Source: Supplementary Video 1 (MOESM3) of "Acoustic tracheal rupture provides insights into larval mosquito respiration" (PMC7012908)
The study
The authors use underwater sound pulses (acoustic larviciding) on culicine mosquito larvae, and examine the anatomy of the larval tracheal system and siphon by light microscopy, to ask how the larvae hold and exchange gas.

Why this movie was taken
It is part of the anatomical description of the siphon. It shows a larval siphon at high magnification while it moves. Inside run the two dorsal tracheal trunks (DTTs); each leads towards a felt chamber, the terminal chamber between trunk and spiracle. The perispiracular lobes at the tip can open and close. The paper's specimens were unstained, unfixed and imaged without a cover slip, alive or recently exposed to sound; such anatomical views used a compound microscope with a dark-field light source and a USB camera. There is no fluorescent marker; colours are not reporters. Single panel. Species, instar, whether this larva was sound-treated, frame interval and scale are not stated for this file.

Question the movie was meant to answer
What happens to the posterior ends of the tracheal trunks, where they meet the felt chambers, when the siphon moves: do their position, shape or width change?

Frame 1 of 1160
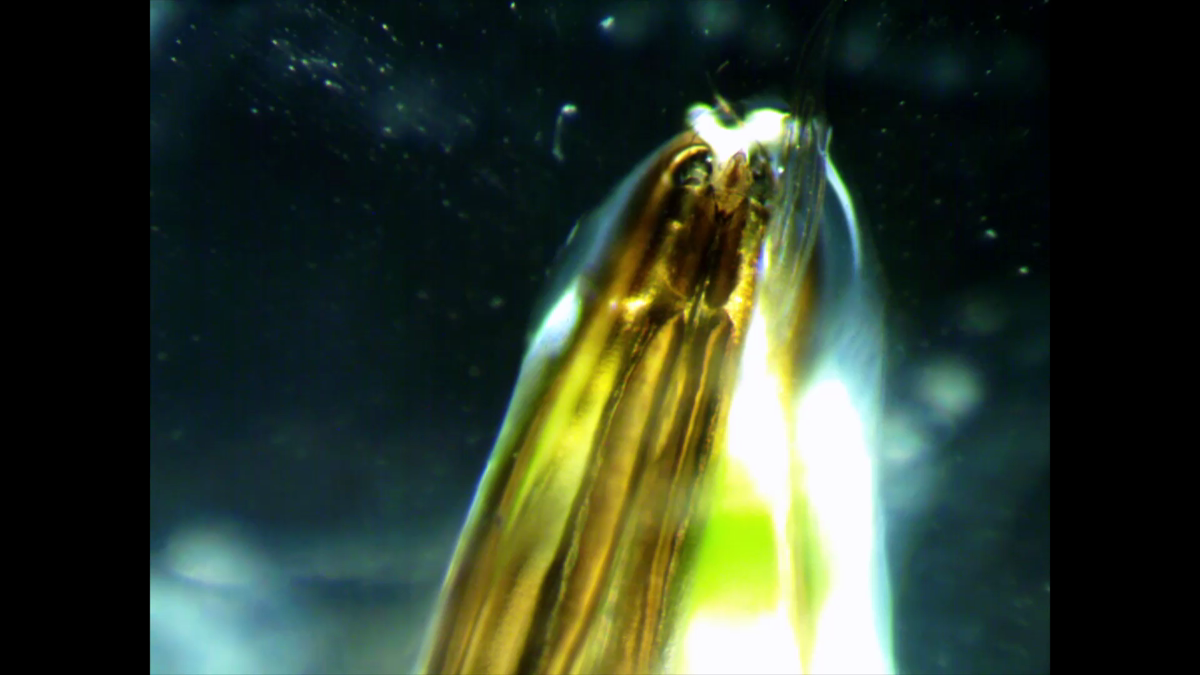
The culicine larva breathes through this siphon, a stiff cuticular tube that carries its two dorsal tracheal trunks (DTTs) to the water surface. In culicines generally, air enters at spiracles guarded by the perispiracular lobes, crosses the felt chambers, whose cuticular lining is thought to keep out water and particles, and runs forward in the trunks. Spiral thickenings (taenidia) hold a trunk open against collapse yet let it bend and lengthen. When an Aedes togoi larva leaves the surface, its lobes fold into a cone that seals the spiracle, helped by surface tension and water pressure [PMC5316934]; muscle probably contributes.

Here the trunks run side by side up the siphon as long dark-edged tubes, their sharp outlines consistent with gas inside, since air and wet tissue differ strongly in refraction. Just short of the tip each seems to meet a darker, blunt-ended body, probably its felt chamber, and this junction is the place to watch. If muscles or haemolymph pressure act on it, the trunk ends could shift, fold or narrow; if the whole siphon merely tilts, trunks and chambers should move together.

One trunk runs nearly straight to its junction. The other already tapers there, its outer wall bending in toward the midline with a paler space between it and the chamber, so a tapered end is not in itself a sign of squeezing. Glare at the tip leaves the lobes' position uncertain, and one still frame cannot show whether muscle is active.

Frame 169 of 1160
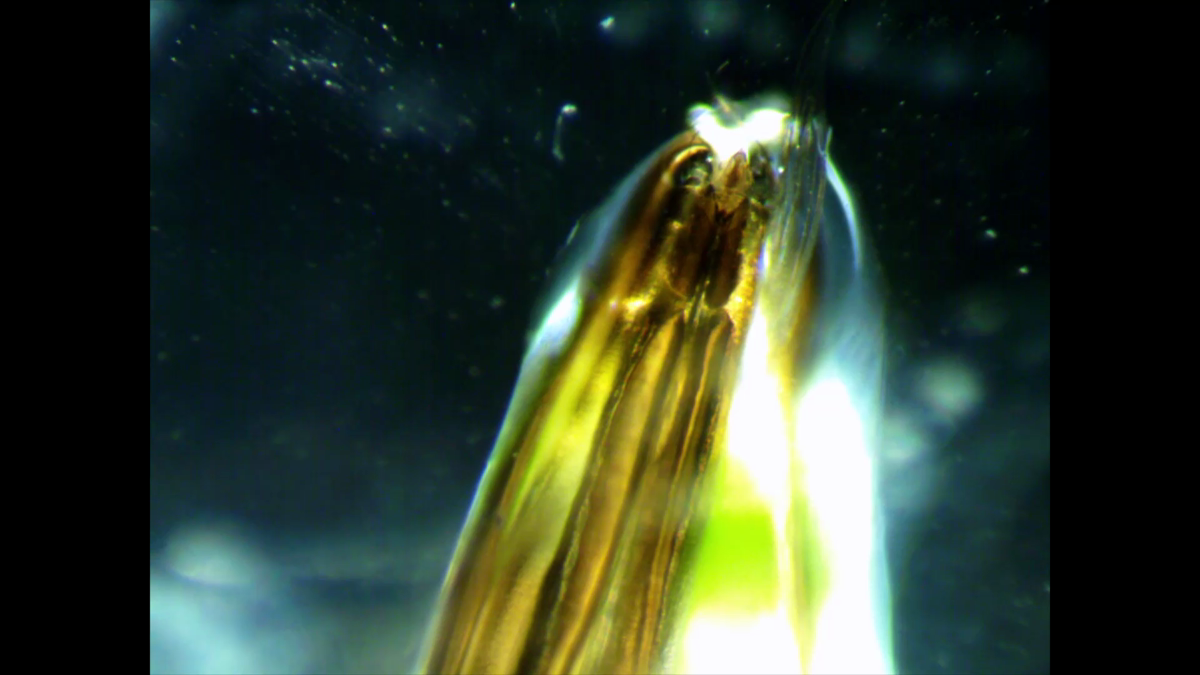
The siphon looks at rest whenever the camera shows it. The picture refreshes only about once every 84 frames, so this stretch offers just two or three separate glimpses, and a twitch between them would be missed. Across those glimpses both trunk ends keep their position to within about a fiftieth of a trunk width, along with their width and course up to the blunt, dark bodies that are probably the felt chambers. The siphon wall is just as still, so this gives a baseline for judging later movement.

Only the extreme tip differs slightly: a faint haze now extends from the bright perispiracular region. A lobe may have shifted a little, but a change in reflection would look the same, so this is not evidence of opening or closing.

The steady trunk outlines mean no lasting muscle pull or haemolymph pressure change large enough to displace or squeeze the junction is apparent. That fits a quiet larva, whose taenidia would hold the trunks open without muscular effort, but stillness alone cannot tell a resting animal from one impaired by sound.

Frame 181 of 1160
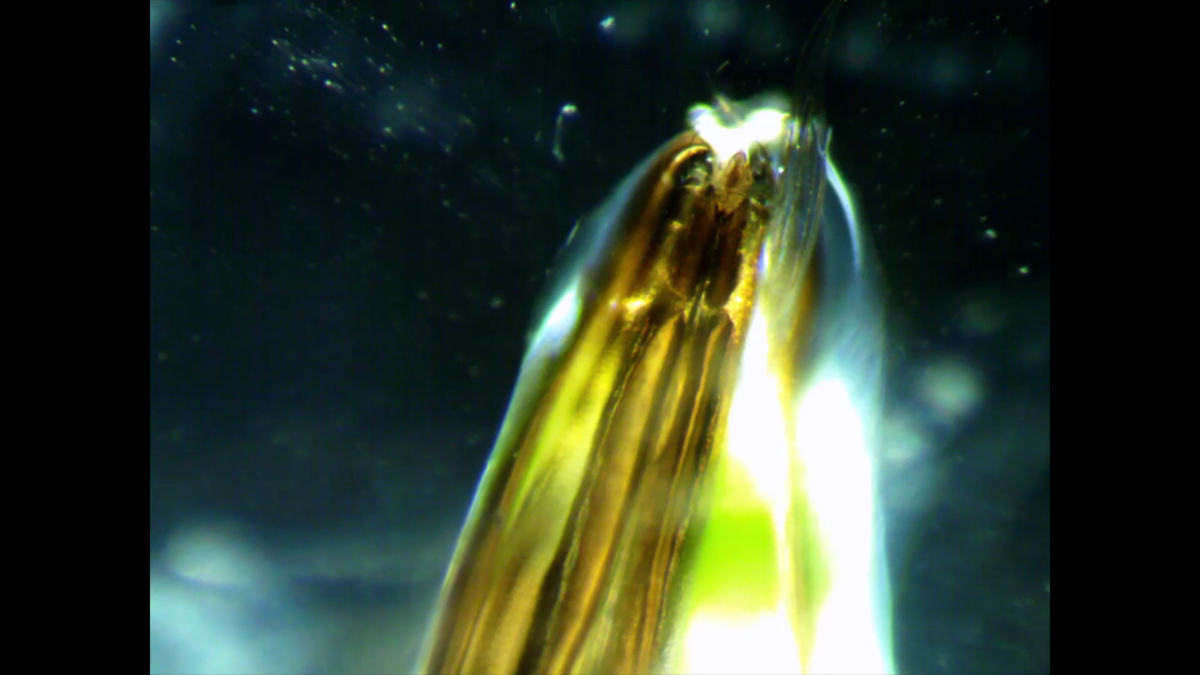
Nothing new can be learned about the siphon here, because the camera had not refreshed its picture since the last note. The trunk ends, the probable felt chambers, the gap between them and the perispiracular region are therefore the same view seen twice, and their sameness is not evidence of rest.

The baseline still rests on the earlier glimpses. In those the trunks stayed open and in place, which suggests that any muscle tone or haemolymph pressure on the junction was steady or too weak to displace it. Ventilatory pumping cannot be judged from so few views, although gas could diffuse along open trunks without moving their walls. Whether the larva is resting or impaired remains open.

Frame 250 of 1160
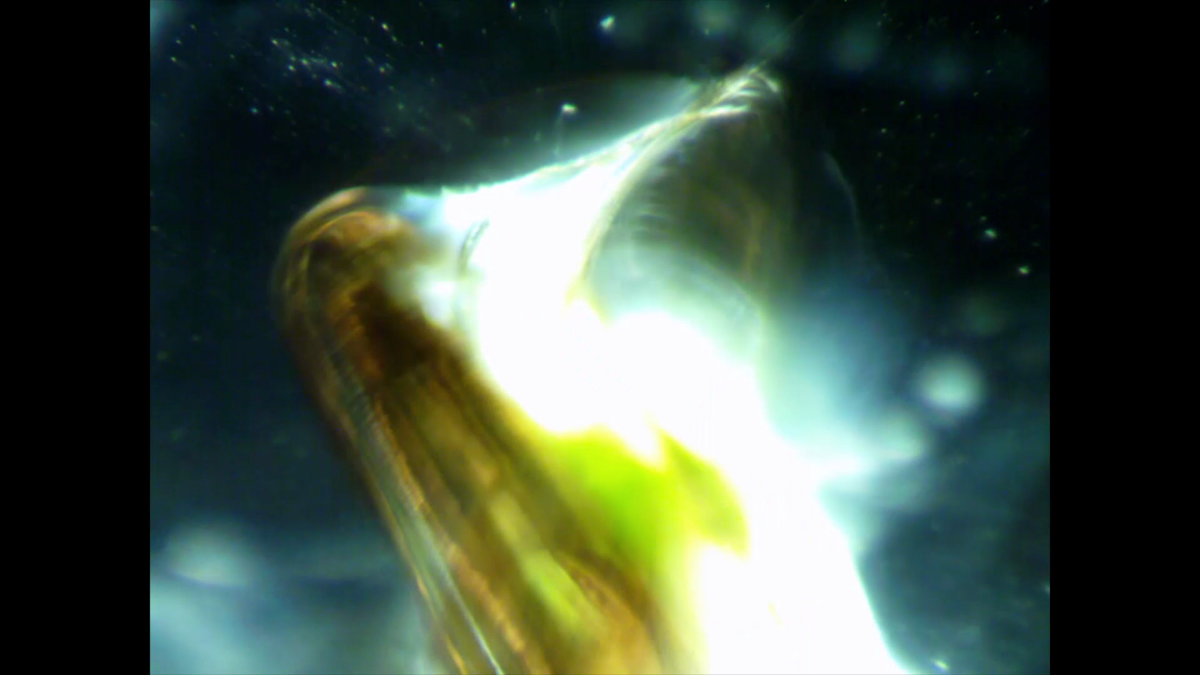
The larva has swung the siphon through roughly forty-five degrees between one camera view and the next, while the surrounding debris stays put. This was therefore not a stage shift. Because the stroke fell between two views, neither its speed nor whether it came as one stroke or several can be told. Muscles of the last abdominal segments probably flexed the stiff siphon at its base, although a push from outside cannot be excluded. If the larva moved itself, complete paralysis is ruled out, but sound injury is not.

The siphon tip has parted from a bristle-tipped structure that had lain beside it, perhaps the anal segment with its setae. A bright, concave-edged sheet with fine streaks spans the gap, probably wetted setae drawn together by surface tension rather than an opened perispiracular lobe.

The trunks turned with the siphon, still running as long lines toward the darker probable felt chambers, so most of their displacement is whole-siphon motion. The siphon is smeared although the debris is sharp, so it was probably still moving as the view was taken, or had left the focal plane. A banded strand not evident before now shows along one wall, which suggests some roll as well. The narrow junction gap is no longer distinct, so narrowing, folding or sliding there cannot be judged.

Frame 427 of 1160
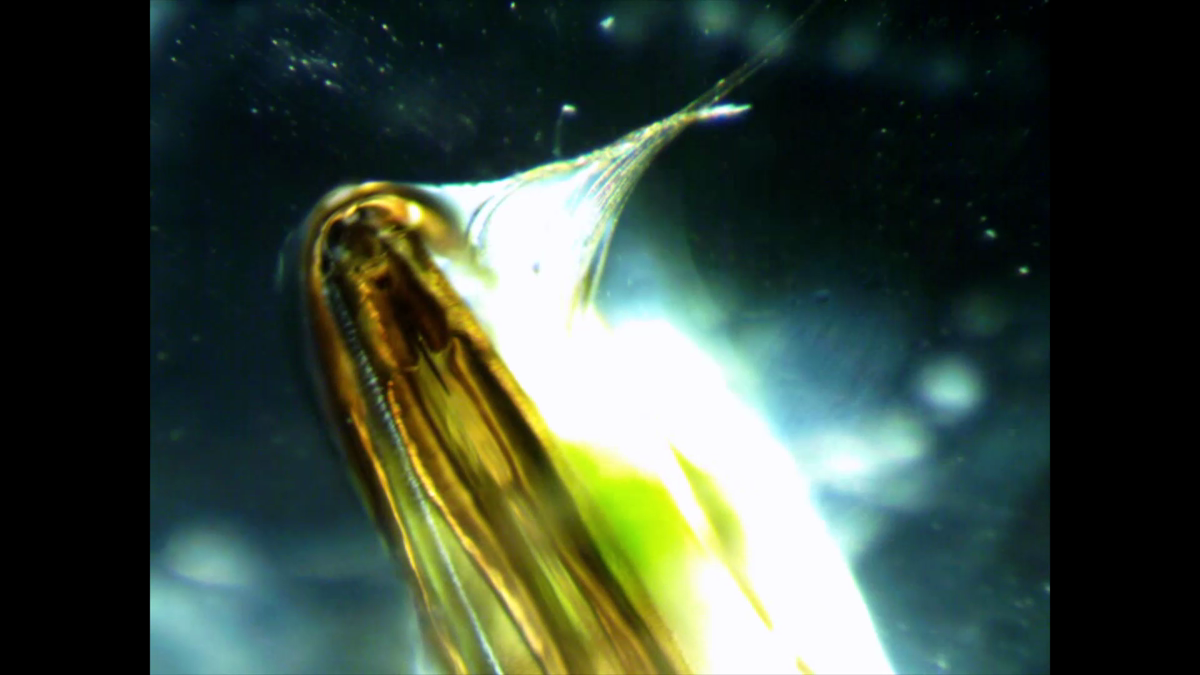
The larva has stopped the large swing, and its siphon now creeps back a degree or two toward its starting side. Trunks and chambers travel together in this drift, and the whole siphon sharpens, so it is probably settling after the stroke rather than making a second one.

The trunk–chamber junction is readable again. Each dark, probable felt chamber ends abruptly where the paler trunk begins, and the trunk on the side of a finely cross-banded strand reaches almost to its chamber, broad and with hardly any gap. Between the last two views the trunk ends keep their place against the chambers within what the softer focus lets one judge. Soft tissue just inside the siphon wall, however, seems to slide toward the siphon base by about a third of a trunk width, so the contents may already be shifting inside the stiff tube. The dark, pointed sliver now visible between the chambers may be a standing fold or septum revealed by the better focus. The trunks beyond stay wide, with no sign of collapse. The banded strand runs along one wall to the tip; it may be a taenidia-ringed trachea or a muscle.

The domed tip suggests folded perispiracular lobes, though a closing movement was not seen. Fine setae run through the bright sheet beside the siphon and converge to a point, as in a wet bristle tuft bundled by surface tension.

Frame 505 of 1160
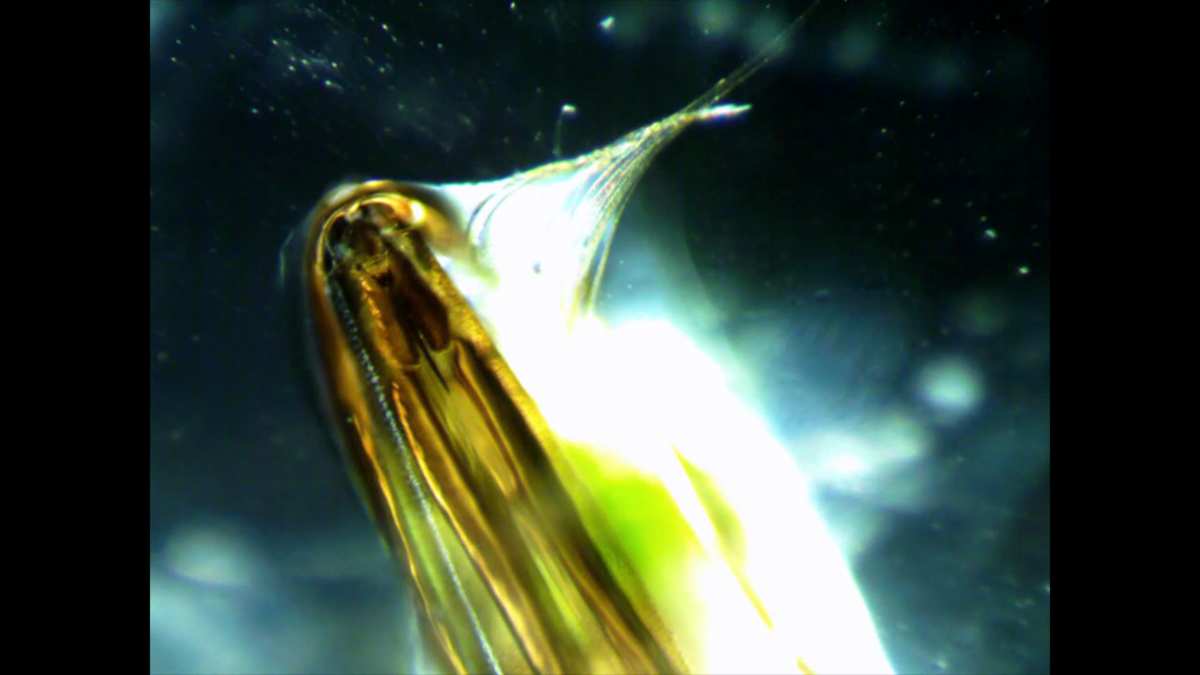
Both trunks have begun to slide away from their felt chambers, toward the siphon base. Each trunk end moves by about an eighth to a sixth of a trunk width, while the chambers, the cross-banded strand and the siphon wall keep almost the same places relative to one another. The siphon as a whole turns only about half a degree further back, so the slide happens inside the tube and is not tilting. Soft tissue inside the wall on the strand side slides the same way, and farther.

The movement of both trunks and neighbouring tissue together points to a shift of the siphon's contents against its stiff shell. The body may be drawing them forward, or haemolymph and tissue pushed tipward by the swing may be settling back; the frames cannot separate these. The trunks keep their width, probably braced by their taenidia.

The dark, pointed sliver between the chambers does not move with the trunks, so it is probably a standing fold or septum fixed to the chambers. The cross-banded strand shows no obvious shortening, which does not settle whether it is a trachea or a resting muscle. A hollow beneath the domed tip is clearer, but the lobes have not visibly opened.

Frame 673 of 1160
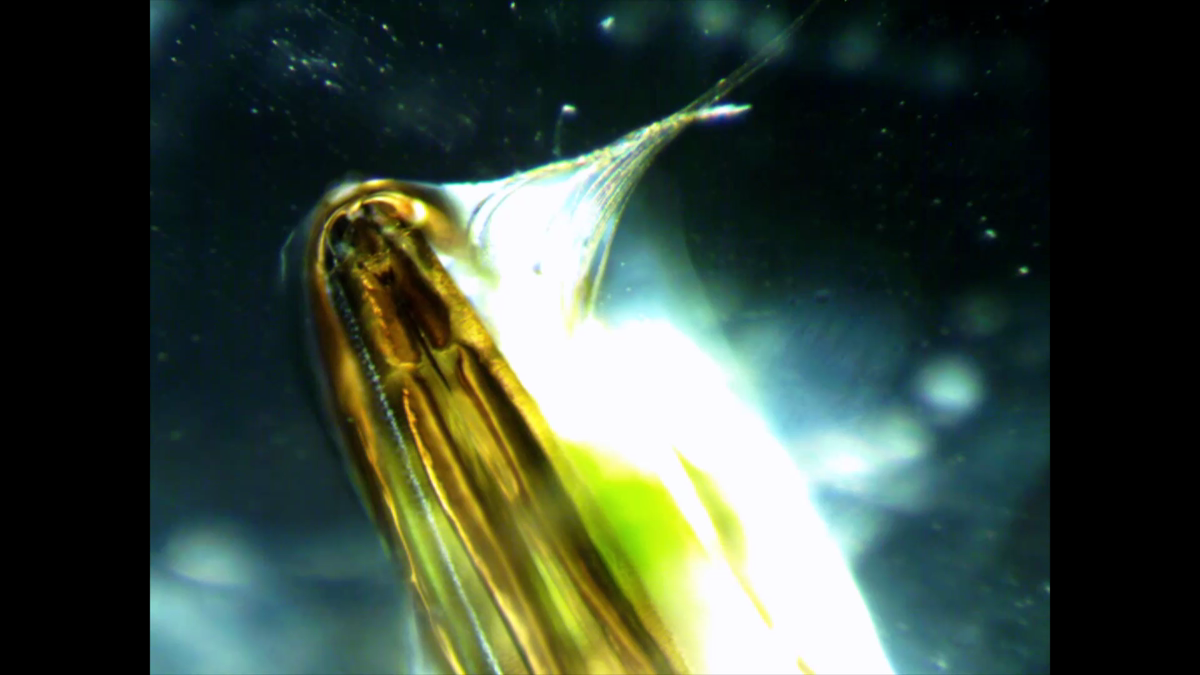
Both trunks keep sliding toward the siphon base while their felt chambers stay put. The trunk on the side of the cross-banded strand moves about a third of a trunk width and the other about a sixth. The slide is spread over successive views and is slower by the last one. It opens a pale gap between the strand-side trunk and its chamber. The siphon itself hardly turns, and the chambers, strand and wall keep their relative places, so neither a tilt of the siphon nor a refocus would give this lengthwise slide.

The trunk ends also draw slightly together toward the midline. On the strand side the outer and inner walls shift inward by similar amounts, so the tube is displaced rather than squeezed. Its end looks more tapered mainly because the naturally narrowing part has come clear of the chamber. A small roll could add to the sideways part, but not to the lengthwise part.

The junction probably works as a flexible neck between a fixed chamber and a mobile trunk. Tension from the body farther forward, or haemolymph and soft tissue settling after the swing, could each draw the trunks down; soft tissue inside the siphon wall still slides with them. Taenidia would resist collapse, and none is seen. The lobes show no opening.

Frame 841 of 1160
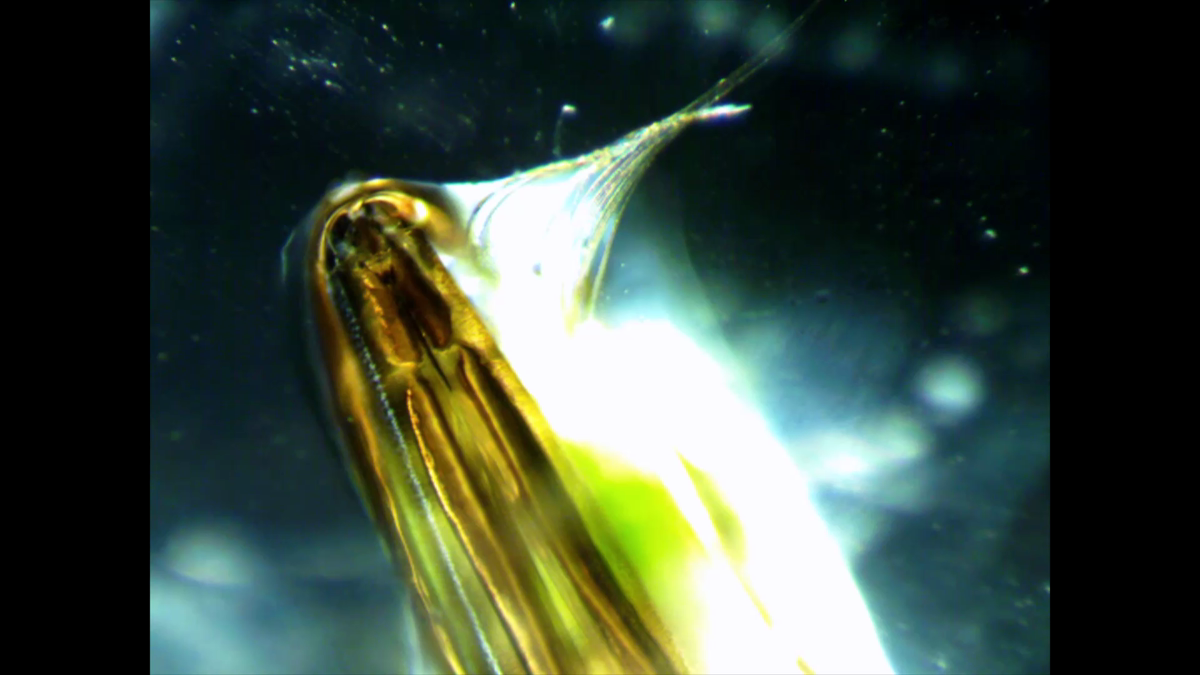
The trunks' slide away from the felt chambers is dying out. The strand-side trunk moves only about a fifteenth of a trunk width farther toward the siphon base, most of it early in the interval, and the other trunk hardly moves lengthwise. The pale gap before the strand-side chamber stays open, and both trunks keep their width. The dark sliver between the chambers stays with them.

A movement that slows smoothly and does not rebound looks more like passive settling, as tissue and haemolymph come to equilibrium after the swing, than like a brief twitch. A steady pull from the body reaching its limit would look similar. A progressive collapse is unlikely, because the walls do not close in and the motion is ending. No repeated widening and narrowing appears, but with only a view every 84 frames or so, ventilatory pumping between views would be missed. The perispiracular lobes show no opening or closing.

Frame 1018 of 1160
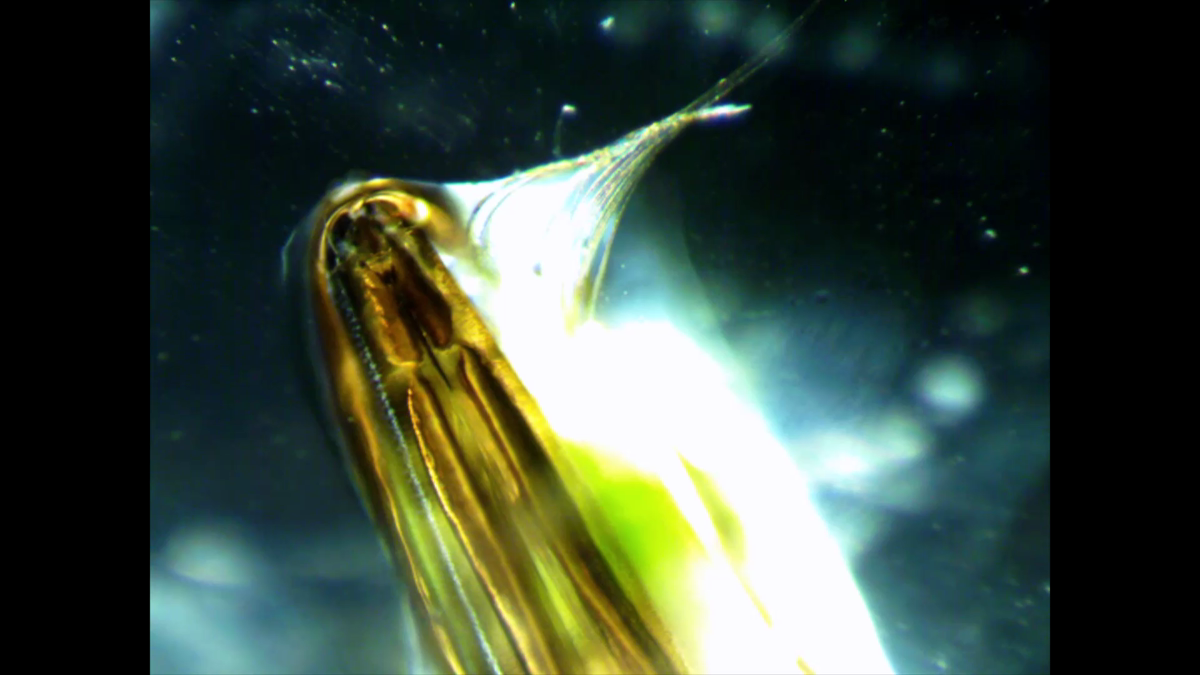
The trunk–chamber junctions have stopped moving, and each trunk end holds its new place to within about a fiftieth of a trunk width. The strand-side trunk still ends short of its felt chamber across the same pale gap, the other trunk keeps its bent outer edge, and the dark sliver between the chambers has not changed length. The whole siphon creeps very slightly farther back toward its starting side, carrying trunks and chambers together.

The halt makes a fluctuating muscle pull less likely. A joint that has come to rest passively, or a very steady tension or haemolymph pressure, fits better, but the few views cannot choose between these.

The pale gap is probably a flexible neck or surrounding tissue exposed where the trunk has drawn away. A gas column receding inside a fixed tube fits less well, because the trunk's beaded outer wall moved along with its end. No gas–liquid boundary is seen advancing, so there is no sign of flooding. The perispiracular lobes again show no opening or closing.

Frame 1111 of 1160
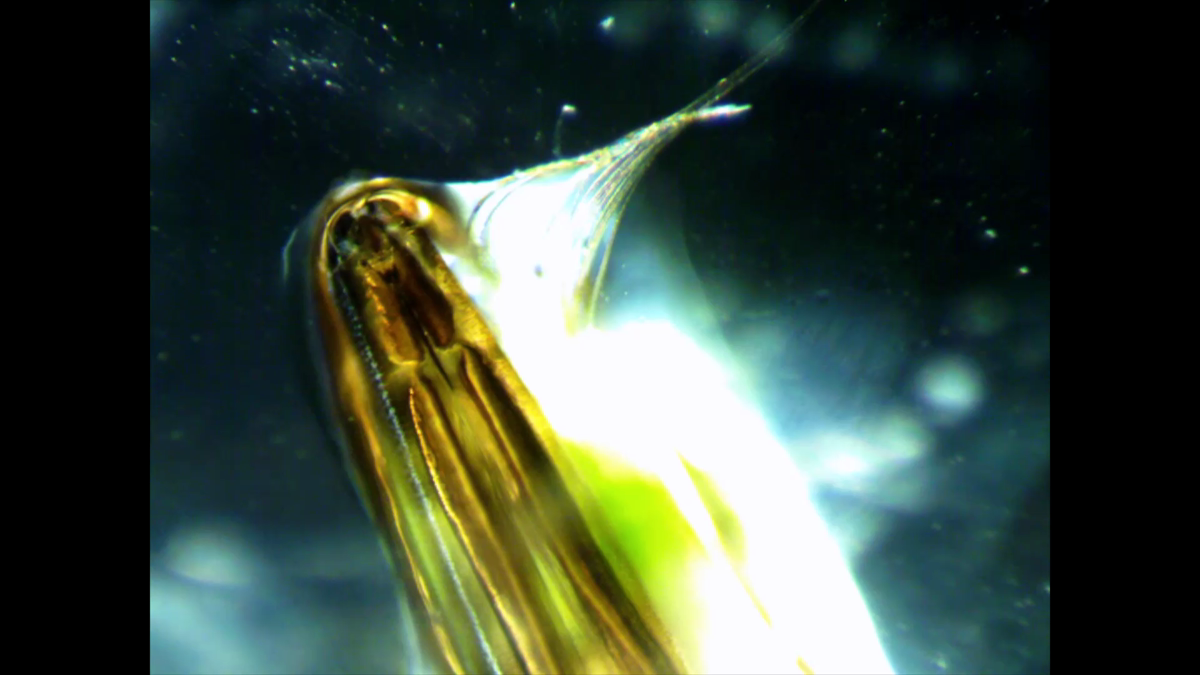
Both trunk–chamber junctions keep the arrangement they reached when the slide ended, and they hold it near the end of the movie. The strand-side trunk still ends across a pale gap from its felt chamber, and the other trunk keeps its bent outer edge and its width. The siphon still creeps by a fraction of a degree, carrying trunks, chambers and strand along as one. The cross-banded strand neither shortens nor changes its spacing noticeably, so it gives no sign of contraction, whether it is a muscle or a trachea.

With no rebound, the joint between trunk and chamber is probably either slack and at rest or held under constant load. A larva that moved again would help separate these: a slack joint should shift with each flexion, whereas one under load should recoil when the load ends. For now, the evidence that trunk ends can move relative to their chambers rests on one slow slide of both trunks after one swing, with no collapse, pumping or lobe movement seen.

